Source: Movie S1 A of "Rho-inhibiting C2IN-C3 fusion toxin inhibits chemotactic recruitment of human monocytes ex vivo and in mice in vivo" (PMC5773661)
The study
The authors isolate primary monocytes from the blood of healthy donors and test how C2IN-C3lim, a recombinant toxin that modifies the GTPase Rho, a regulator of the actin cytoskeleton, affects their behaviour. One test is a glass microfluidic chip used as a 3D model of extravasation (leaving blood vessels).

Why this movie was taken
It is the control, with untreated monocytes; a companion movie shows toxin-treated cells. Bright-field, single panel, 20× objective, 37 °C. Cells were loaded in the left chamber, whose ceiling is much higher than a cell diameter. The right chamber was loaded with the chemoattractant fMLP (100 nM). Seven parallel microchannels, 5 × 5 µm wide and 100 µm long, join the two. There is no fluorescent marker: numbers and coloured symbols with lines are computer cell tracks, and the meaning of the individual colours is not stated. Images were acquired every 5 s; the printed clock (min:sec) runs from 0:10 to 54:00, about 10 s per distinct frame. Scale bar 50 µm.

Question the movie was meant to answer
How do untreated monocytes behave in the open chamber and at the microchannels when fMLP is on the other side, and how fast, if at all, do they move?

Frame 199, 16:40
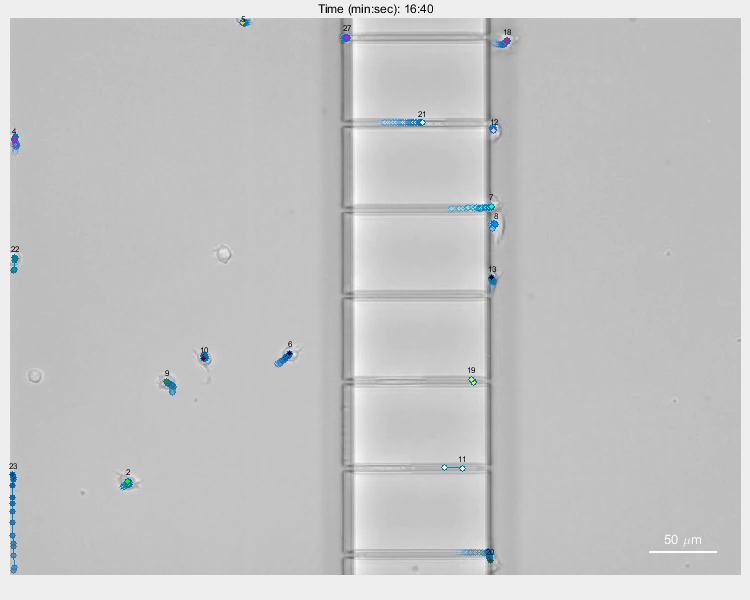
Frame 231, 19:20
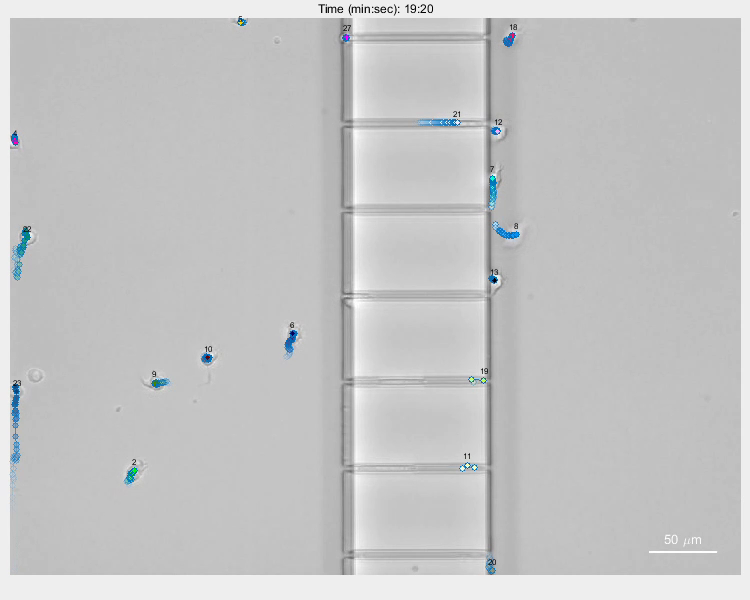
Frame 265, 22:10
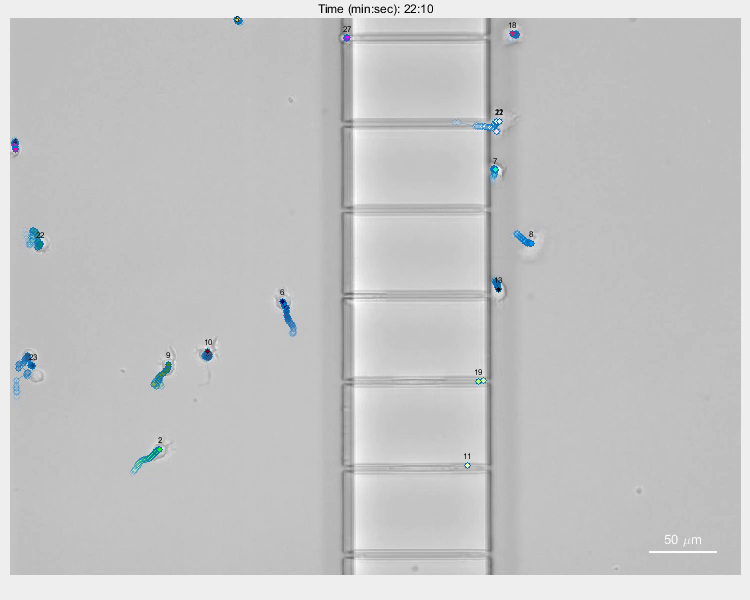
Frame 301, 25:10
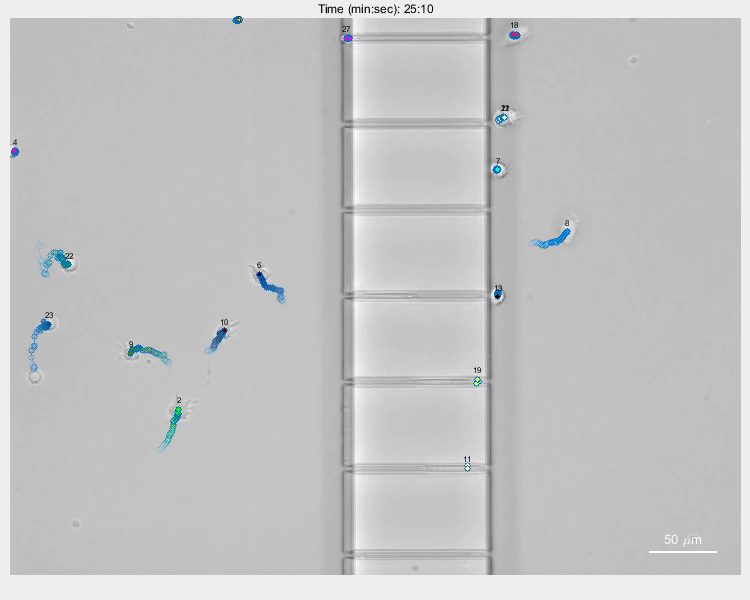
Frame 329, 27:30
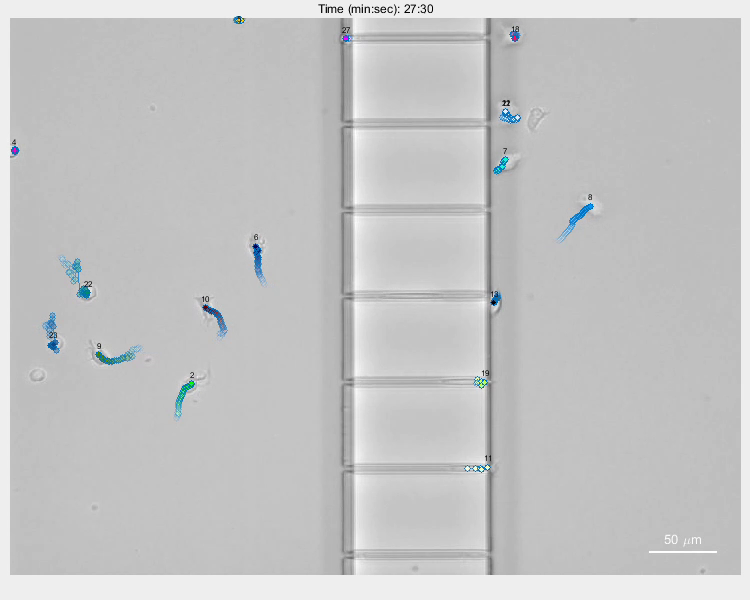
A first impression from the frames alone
Cells parked in channels and hesitant floor cells become motile within a few minutes of each other. Cell 11 hardly moves for about 15 min and 19 settles for a long period, then both advance from about 20:00. Floor cells 2 and 9 start sustained runs at 20:00-22:10, and 10 frees its body by 25:10. Confined and open cells differ in geometry, so near-simultaneous release suggests a shared change: chemoattractant arrival, altered flow, warming or maturing adhesion. Pure diffusion is a weak explanation for the floor. A hemispherical steady-state estimate for one 5 x 5 x 100 µm channel gives only about 0.1% of source concentration 50 µm from its mouth, or about 0.1 nM. Flow-carried fMLP or a signal relayed by other leukocytes would be needed, if chemoattractant is the trigger. Cell 4 starts only around 43:00, so not all cells respond.

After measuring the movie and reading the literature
Four floor monocytes speed up around 20 minutes
In this one control movie, four of six blood monocytes that were on the open floor from the start, and one of two stalled in channels, sped up within about two minutes of each other some 20 minutes in; leftover flow in their chamber had faded about six minutes earlier, but a causal link is untested and chance is not excluded.

The tests that would establish a cause (replicate untreated chips, flow stopped at set times, dye in the fMLP, no fMLP) cannot be run here. What follows is timing in one movie.

The first reader saw channel cells 19 and 11 and floor cells 2, 9 and 10 become motile around 20 min. On the floor this holds in the bodies: with the overlay masked, 2, 9, 10 and also 6 rise from about 3-4 to 8-11 µm/min at 19.7-21.7 min. That is four of six left-floor cells in view throughout; 4 and 5, both at the image edge, do not respond, and entrants 22 and 23 were moving several minutes earlier. Shifting traces in time gives p = 0.004 for the four, 0.021 for the reader's three, but 0.064 without cell 9 and 0.12 over all twelve traces, and the choice was post hoc. Cell 6 rises gradually.

In channels the markers mislead: they sit up to 67 µm ahead of bodies, and marker 11 stands still while its body runs. Body kymographs show 11 parked until 20.0 min, then moving, then pausing again. Cell 19 creeps, slips back and accelerates over 20-27 min. So one of two channel cells joins the cluster, and pauses at other times make coincidence likely. Other confined cells crossed at about 7-12 µm/min well before 18 min. Of four right-side cells, one has a modest rise near 22 min. There was no chip-wide switch.

Floating particles reveal coherent flow along the left chamber, about 250 µm/min at first and 60-95 µm/min later, last seen at 13.0 min. Syringe-pump loading is the natural source (inference). The floor cells speed up 6-8 min later, and 2, 9 and 10 show no rise in the first minutes after flow fades, which counts against a direct effect.

Shear of about 0.001 dyn/cm2 (estimate) is far below stresses used on neutrophils. Build-up of fMLP is possible, but diffusion is faster than the lag and cells do not head for the channels. Maturing adhesion would explain why confined cells were exempt, but is untested. Warming is unlikely. Coincidence is a serious rival at about 30%.

The toxin-treated companion shows no rise and no coherent flow, but is no replicate. Fig. 5 pools speeds without time, and the passages read mention neither onset nor residual flow. Leukocytes quiet under flow and motile when static are already described. The useful part is a caution: early minutes of this movie include flow, and channel markers are not bodies.

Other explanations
1. Independent onsets that happen to cluster (about 30%). For: four cells; p = 0.12 over all twelve traces; p reaches 0.064 when cell 9 is left out; 4 and 5 silent, 22 and 23 earlier, 7 and 19 later, 10 with a larger later step. Against: p = 0.004-0.005 for the floor four, 0.021 for the reader's three.
2. fMLP or a self-made signal building up on the left floor once flow stops (about 20%). For: order of events; varied headings fit chemokinesis. Against: diffusion over 150 µm takes of order 0.5 min (estimate), shorter than the lag; during 20-28 min cells 2, 9, 10, 6 and 22 have no common heading to the channels. Untested without tracer or no-fMLP control.
3. Relay such as LTB4 (about 3%): described for neutrophils (search results); untested. Cells 22 and 23 arriving just before is compatible, not evidence.
4. Warming (about 4%): 37 °C stated; channel speeds were normal early.
5. Pressure change across channels freeing 11 and 19 (about 3%): 19 accelerates over 6 min, 11 steps, neighbours do not jump.
Tracking artefact: excluded for floor cells (label and body agree to 3-4 px); real for channel marker positions.

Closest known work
Nearest opened: PMC4052238 (passages). Its introduction reviews that neutrophils project pseudopods and migrate on glass when static, and retract and round up under shear, involving the formyl peptide receptor. Same: flow versus static contrast. Differs: neutrophils, 0.1-4 dyn/cm2 (about 100 times or more above my estimate here), no onset timing. Left as new: only the clustered onset of four monocytes after weak flow fades, in one movie.
PMC5465076 (opened, passages): neutrophils in 100 nM fMLP gradients under flow, scored for flowtaxis; continuous designed flow, no wake-up after it stops.
PMC5773661 (source; opened, passages): pooled speeds only.
PMC8033042 (search result only): chemokinesis versus chemotaxis in T and dendritic cells.
My ten searches found no report of near-simultaneous monocyte onset after loading flow decays; the search is narrow.

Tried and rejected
First kymograph used wrong channel rows; memory error. Cell tracks were cut where they swapped or merged: 9 after 40, 10 after 38, 6 after 36 min; 23 (locked on a bystander), 12 and 24 (merged) excluded; 10 re-seeded. Cell 22's track before about 15-17 min is another edge cell and is not used. Cell 5 was checked by marker position and by eye only, because it is clipped at the top edge. Particle links after 20 min include implausible fast matches; only coherence is used. Right-chamber flow: too few links. Companion channel structures drift and some reverse near 40 min, but display steps affect its kymographs, so no pressure claim is made. Uniform-onset probabilities are post hoc and not relied on. Leave-one-out synchrony was added on review and is weaker (p up to 0.064). Searches mostly returned engineering papers.

